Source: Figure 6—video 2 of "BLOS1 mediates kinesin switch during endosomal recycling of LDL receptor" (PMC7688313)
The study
The authors study how the LDL receptor is returned to the cell surface in liver cells. They ask whether BLOS1 (gene BLOC1S1), a small protein shared by the complexes BLOC-1 and BORC, and kinesin motors have a part in moving recycling endosomes along microtubules.

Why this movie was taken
It films recycling endosomes in living human Hep G2 cells with stable shRNA knockdown of BLOC1S1 (label BLOC1S1-KD). Control cells are in a separate movie. The cells express RAB11A-GFP, a recycling endosome marker, shown in grayscale. There is one boxed panel, from confocal imaging at one image per second for 120 s; no clock is printed, and the file has 239 frames, about 120 of them distinct, so images may be repeated. Circles were added by the authors to mark chosen representative endosomes, and thin coloured lines are their tracks; neither is fluorescence. Scale bar 5 µm.

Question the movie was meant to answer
How do individual RAB11A-GFP-labelled endosomes move over time in BLOC1S1 knockdown cells, including their direction and any pauses?

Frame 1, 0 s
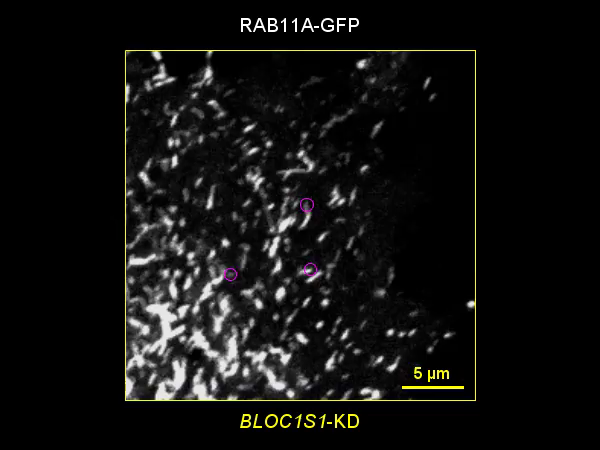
These Hep G2 cells sort endocytosed receptors, including the LDL receptor, into recycling endosomes that carry RAB11A and return cargo to the plasma membrane. From other work, RAB11A in its GTP-bound form recruits effectors and motor adaptors to these membranes. Kinesins generally carry them toward microtubule plus ends, mostly at the cell edge, while dynein pulls them back toward the centre, so an endosome's path reflects which motors are engaged. BLOS1 sits in both BLOC-1 and BORC, and BORC is known to couple lysosomes to kinesins through ARL8. With BLOC1S1 knocked down, the movie asks whether recycling endosomes still make long outward runs, or instead pause and reverse.

At the start, the cell still has abundant RAB11A-positive membranes, so knockdown has not abolished the compartment. Large, branched, partly merged tubules and clusters crowd one region, probably near the cell centre, and give way to separate puncta and short rods that thin out toward the dark area, probably the cell margin. Some endosomes do lie far out. Many rods share an oblique orientation, consistent with alignment along microtubules, which are unlabelled. The three circled endosomes lie between the dense region and the sparse periphery. A single frame cannot show their direction, nor whether this distribution differs from control.

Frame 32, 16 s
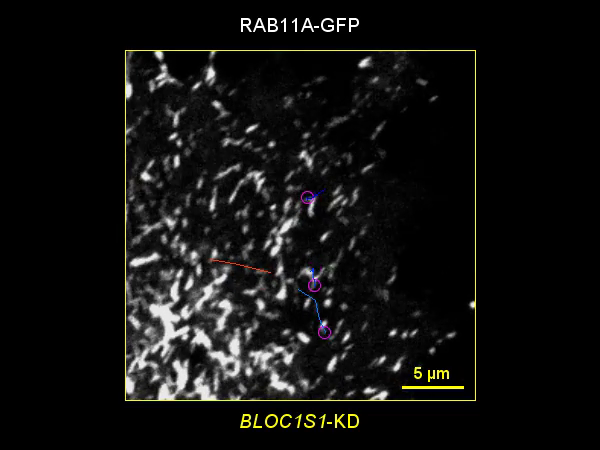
Recycling endosomes in the knockdown cell can still make fast, motor-like runs, but some of these do not carry them steadily outward. The tracked endosome nearest the dense region travels about 3 µm toward the periphery in roughly 5 s, then turns and runs back about 5 µm within 3 s, ending about 2 µm deeper than it started. Its track then ends, perhaps because it left focus or merged with other membranes. Dynein probably took over from kinesin; its offset return path also allows a switch to another microtubule.

The upper endosome shuttles 1–2 µm outward and back, with almost no net gain. The middle one pauses for about 15 s, then moves about 1 µm, more sideways than outward. A newly tracked endosome covers about 4 µm in about 4 s, also largely along the margin. Meanwhile the large tubular clusters barely move. These are chosen examples, so whether reversals and pauses exceed control cannot be judged here.

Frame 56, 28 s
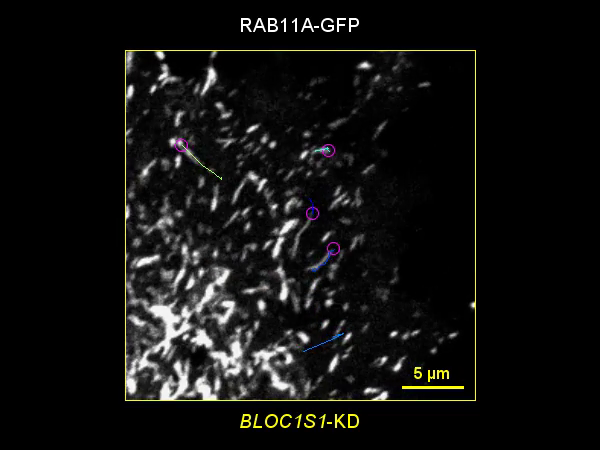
Recycling endosomes in the knockdown cell still engage active motors, but the fastest tracked runs now head away from the margin, probably powered by dynein. The lowest tracked endosome first gains about 1.5 µm outward by 19 s and jitters there for about 5 s, then runs about 3.5 µm toward the dense tubules within about 2 s, after which its track ends. A tubular endosome farther inside swings its tip off its original line and pulls away about 4 µm on a nearly perpendicular path, its body trailing along the route, until it reaches a bright cluster. It probably transferred to a crossing microtubule.

Outward movement persists but is shorter. The middle endosome undoes its earlier 1 µm excursion, pauses about 5 s, then travels about 2.5 µm obliquely outward as a curved tubule. An endosome newly tracked near the margin advances about 1 µm and stalls. The upper one tracked from the start, now at the tip of a thin tubule, creeps back about 1 µm. Loss of BLOS1 therefore does not abolish outward transport here, though residual BLOS1 or other adaptors could sustain it.

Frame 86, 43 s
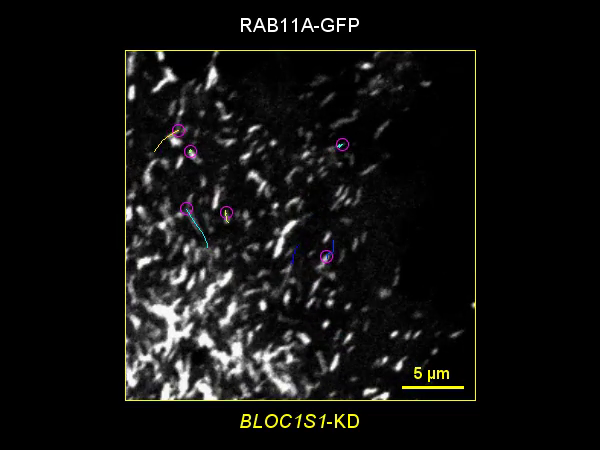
Recycling endosomes in the knockdown cell keep active motors, but several outward gains are small or undone. The upper endosome tracked from the start, at the tip of a thin tubule, retreats about 4.5 µm toward the dense tubules over roughly 9 s before its track ends. The tubule slides lengthwise with the tracked tip trailing, so the pull, probably by dynein, acts farther along it. The middle endosome inches outward, slips back about 1 µm by 35 s, then barely moves. The endosome first tracked near the margin before 28 s steps another 1 µm toward the margin and stalls. The endosome that earlier ran inward backs up slightly, then sits beside a bright cluster for over 10 s, perhaps because opposing motors are balanced or it is tethered.

Fast transport still starts late in the interval: one endosome covers about 3.3 µm in 3 s, mostly sideways, and another about 2.6 µm, obliquely outward. Motor speed therefore seems intact; sustaining outward runs may be the weak point, which needs the control to test.

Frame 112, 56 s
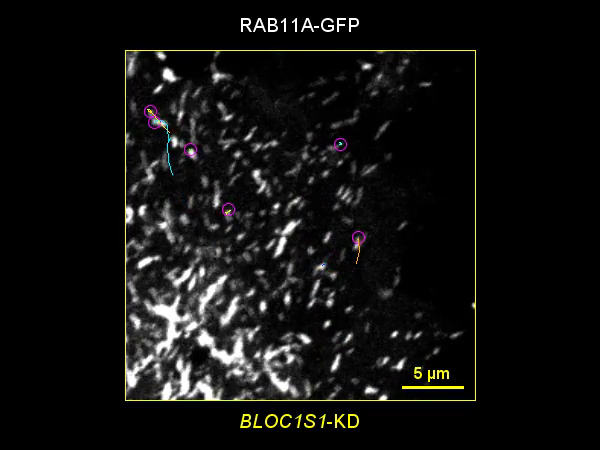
Recycling endosomes in the knockdown cell can still make a long, fast outward run, which weakens my suggestion that sustaining such runs is the weak point. A newly tracked endosome leaves a bright cluster, covers about 5 µm in roughly 4 s along a bent route toward the margin, then stalls for the remaining 8 s. Kinesin probably drove it, using residual BLOS1 or another adaptor.

Farther inside, the earlier 2.6 µm outward mover turns sharply, runs nearly 3 µm and stops without getting closer to the margin. The sideways runner goes about 5.5 µm farther, pauses about 4 s at a bright cluster near that turning point, then moves onto much the same route, so both probably met a microtubule crossing.

Several others hardly move. Beside one paused endosome a thin tubule about 2.5 µm long appears; motors may be drawing it from an anchored body, or it may be passing by. The middle endosome, having lost most of its outward gain, drifts to a bright cluster, where its track ends.

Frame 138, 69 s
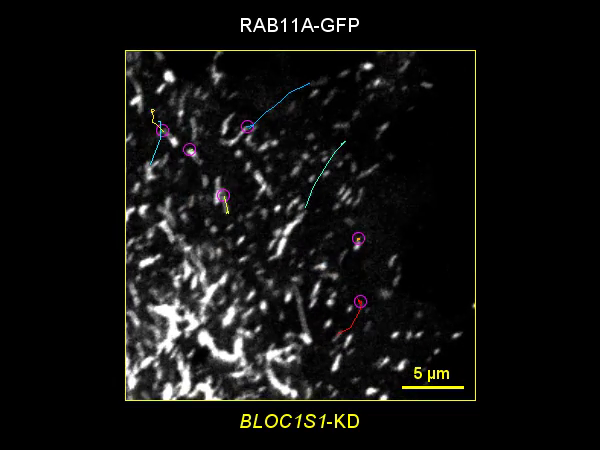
Inward transport dominates the longest tracked runs in the knockdown cell. The upper endosome, parked near the margin, suddenly runs about 6 µm toward the dense tubules, mostly within 4 s, erasing its small outward gains; its track ends beside a bright rod. A newly tracked tubule first runs about 3 µm toward the margin in 2 s, then reverses at once and travels about 6 µm inward along nearly the same path, probably as dynein takes over from kinesin. It then folds into a V and a hook, perhaps as its leading end switches microtubules or meets another tubule. The former sideways runner leaves its pause and moves about 3.5 µm to a bright cluster. Dynein probably drives all three inward runs, so pausing endosomes remain able to engage motors.

Outward-directed movement is shorter: one other new endosome covers about 3 µm obliquely toward the margin in a few seconds, then stalls for 6 s. The earlier 5 µm outward runner stays put, so it keeps its gain. Deeper in the cell, an untracked tubule nearly 5 µm long appears within about 4 s, either pulled out by motors or gliding into focus. Inward bias fits weakened kinesin coupling, but only control tracks can test it.

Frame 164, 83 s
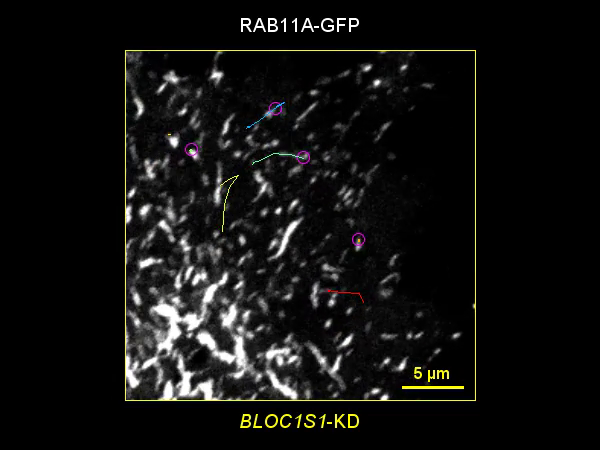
Recycling endosomes in the knockdown cell now run in both directions, so the inward dominance at 69 s was only a phase. The endosome at the folded tubule's tip sits for about 9 s, then retraces its inward path about 3.5 µm outward within 3 s before slipping back nearly 1 µm. Kinesin probably replaced dynein on much the same microtubule. A newly tracked endosome also covers about 4 µm outward, mostly within 3 s.

Other outward gains are lost. One endosome climbs past a rod, turns outward, then reverses about 4.5 µm along a different route, ending deeper than where tracking began. Another breaks its stall of about 10 s and returns 3 µm inward, then stops beside other membranes. The 5 µm outward runner still holds its place.

The untracked long tubule slides roughly its own length away from its former site, favouring whole-tubule transport over extrusion from an anchored body. Opposing motors evidently remain available; whether reversals are excessive needs the control.

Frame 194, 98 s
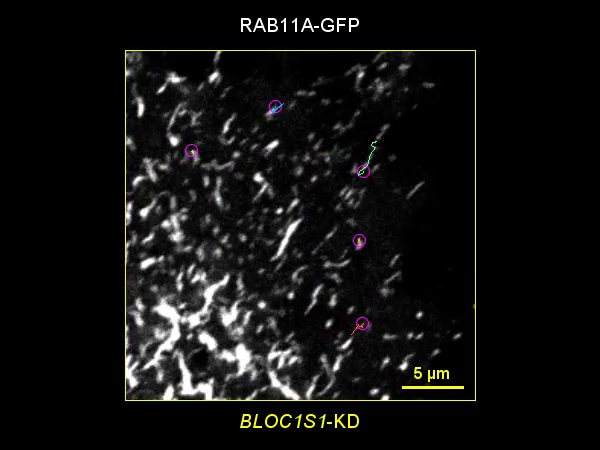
The knockdown cell's recycling endosomes produce the longest outward run tracked so far. The endosome already moving outward at 83 s covers another 6 µm or so within 5 s, bringing the trip to about 10 µm from its visible starting point. This further weakens the idea that sustained outward transport is lost; kinesin probably drove it through residual BLOS1 or another adaptor. After pausing 3–4 s near the margin, the endosome takes a different route almost 3 µm along the margin and slightly inward, then stalls, suggesting a microtubule switch.

Long pauses are the other pattern. The earlier 5 µm outward runner has now held its place for about 50 s, and two upper endosomes only jiggle, perhaps tethered or under balanced motors. A newly tracked endosome moves just over 1 µm outward from the tip of a bright rod, then creeps.

A second thin tubule, briefly continuous with that same bright rod, crosses the untracked long tubule and slides off toward the dense region by about 90 s. The inverted V they form is therefore probably two overlapping membranes, though a branch that detached is possible. The long tubule's outer end then bends onto a similar inward path from about 92 s, perhaps by switching microtubules.

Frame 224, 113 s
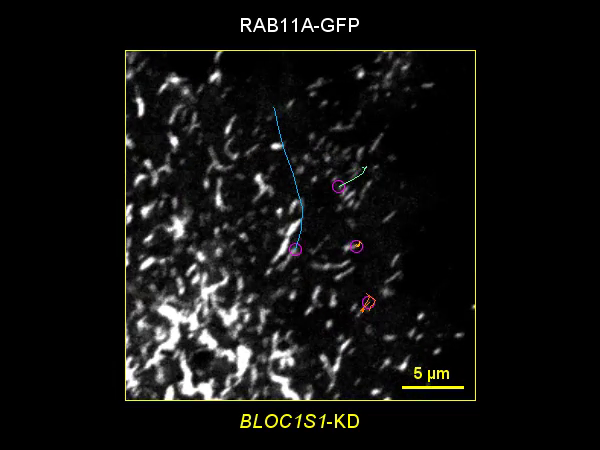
Retrograde transport dominates again, and pausing endosomes in the knockdown cell prove able to launch it. The upper endosome nearer the margin barely moves until about 103 s, then runs roughly 12 µm in about 10 s on a smooth, gently bending path toward the dense tubules, ending beside a bright tubule. It is the longest tracked run so far, at speeds near 1–2 µm/s, probably dynein-driven. The other upper endosome, which had sat still for nearly 70 s, shows a thin tubule pointing inward at 98 s and then runs about 4.5 µm inward by 101 s, before its track ends near a bright cluster. Neither was therefore permanently tethered; balanced motors or a reversible tether fit better.

The former 10 µm outward runner stays stalled until about 108 s, then gives back 2–3 µm. The endosome nearest the lower margin moves about 2 µm outward by 105 s and gives most of it back along a box-like path, perhaps between neighbouring microtubules. The earlier 5 µm outward runner still holds its place, now for just over a minute, and the large clusters hardly move. Outward gains are thus partly lost, but only control tracks can show whether that is unusual.

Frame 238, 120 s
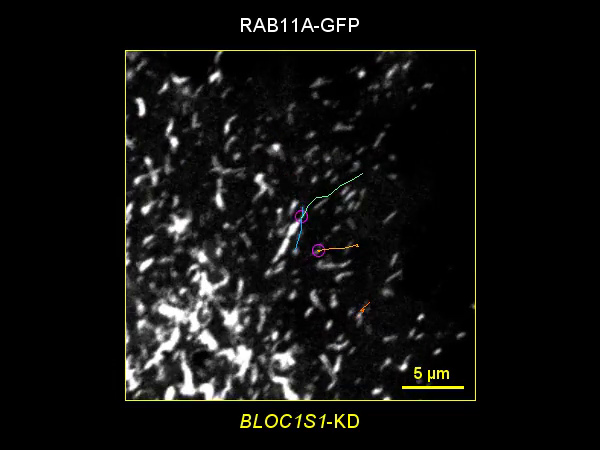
The two best outward runners in the knockdown cell now both lose ground. The earlier 5 µm runner holds its place until about 113 s, then moves about 2 µm inward by 116 s, adds roughly 1 µm by 118 s and stops. Its pause of just over a minute was therefore not permanent anchoring; dynein probably engaged after a tether let go or the motor balance shifted. The former 10 µm runner retreats another 3 µm or so, mostly by 116 s, then creeps along the route of the preceding 12 µm inward run to the tip of the bright tubule. It probably joined the same microtubule, though fusion cannot be resolved here.

Across the movie, fast outward transport survives BLOC1S1 knockdown, but the larger tracked outward gains are wholly or partly undone. In the separate control movie, the seven marked endosomes pause too, yet each backs up by no more than about 1 µm and usually goes on outward. Frequent reversal therefore looks like the knockdown's effect. This fits weakened kinesin coupling that leaves dynein active, probably with incomplete knockdown or other adaptors; chosen tracks from one cell each cannot prove a net inward bias.

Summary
RAB11A-positive recycling endosomes return receptors to the plasma membrane. From other work, kinesins generally carry such endosomes outward along microtubules and dynein carries them inward, and BLOC-1, which contains BLOS1, works with the kinesin KIF13A to form recycling tubules (PMC6280653). In this BLOC1S1-knockdown cell, large tubular clusters probably near the cell centre stay largely in place, while smaller endosomes around them alternate pauses with fast runs.

By 10 s one endosome runs about 3 µm outward and then returns past its start. Inward runs of about 3.5–4 µm follow by 28 s and another of about 4.5 µm by 37 s. A 5 µm outward run appears at 44–48 s, but at 57–66 s one endosome runs 3 µm outward and reverses for 6 µm, while another runs 6 µm inward. One endosome makes the longest outward trip, about 10 µm, by 88 s, then moves along the margin and stalls. The longest tracked run, about 12 µm, goes inward at about 103–113 s. By 120 s both best outward runners have retreated. Motors in both directions therefore remain available, with kinesin and dynein the probable drivers, but outward gains often do not last.

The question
Individual endosomes move in bursts near 1–2 µm/s, both outward and inward, with reversals, sideways moves and pauses from seconds to just over a minute. Outward runs of 5 and 10 µm show that knockdown does not abolish outward transport. The larger tracked outward gains are all at least partly lost, some by immediate reversal (about 6, 59 and 74 s) and some after a pause (about 72, 108 and 113 s).

In the separate control movie (Figure 6—video 1), seven marked endosomes move about 7–24 µm, mostly toward the margin. They pause too, one for about 30 s, but none backs up by more than about 1 µm, and they usually resume outward. The contrast lies in direction after a pause rather than in pausing itself or in a loss of fast movement. This fits weakened kinesin coupling, with residual BLOS1 or other adaptors as possible reasons for the surviving runs. The authors chose the tracks, each condition is one cell, and microtubules and motors are unlabelled, so the size of any inward bias and its cause are not established.

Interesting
1. Paused endosomes can launch suddenly, and here inward. One held its place from about 48 to 113 s, another from about 30 to 98 s, and a third barely moved before a 12 µm inward run. A reversible tether or balanced motors could explain this; the behaviour is clear, the cause uncertain. Acute inhibition of dynein, or of actin and myosin V, during imaging would separate these.

2. Endosomes reuse routes and turn sharply. One retraced its path outward by 83 s, and two others met near an apparent crossing by 56 s. They may favour certain microtubules and switch at intersections. The legends of the paper's movies with labelled microtubules (Figure 7—videos 2 and 3) describe endosomes that pause at intersections and then pass or reverse. I am moderately confident; the same imaging in BLOC1S1-knockdown cells, with acetylated and tyrosinated microtubules told apart, would test whether reversals occur there.

3. Several puncta near the lower margin keep nearly the same arrangement from 0 to 120 s, shifting together by about half a micrometre, while neighbours move. They may be docked near the plasma membrane or held by cortical actin. Confidence is low, because identity between frames is inferred; TIRF imaging with a pH-sensitive cargo reporter and photobleaching would test docking and exchange.

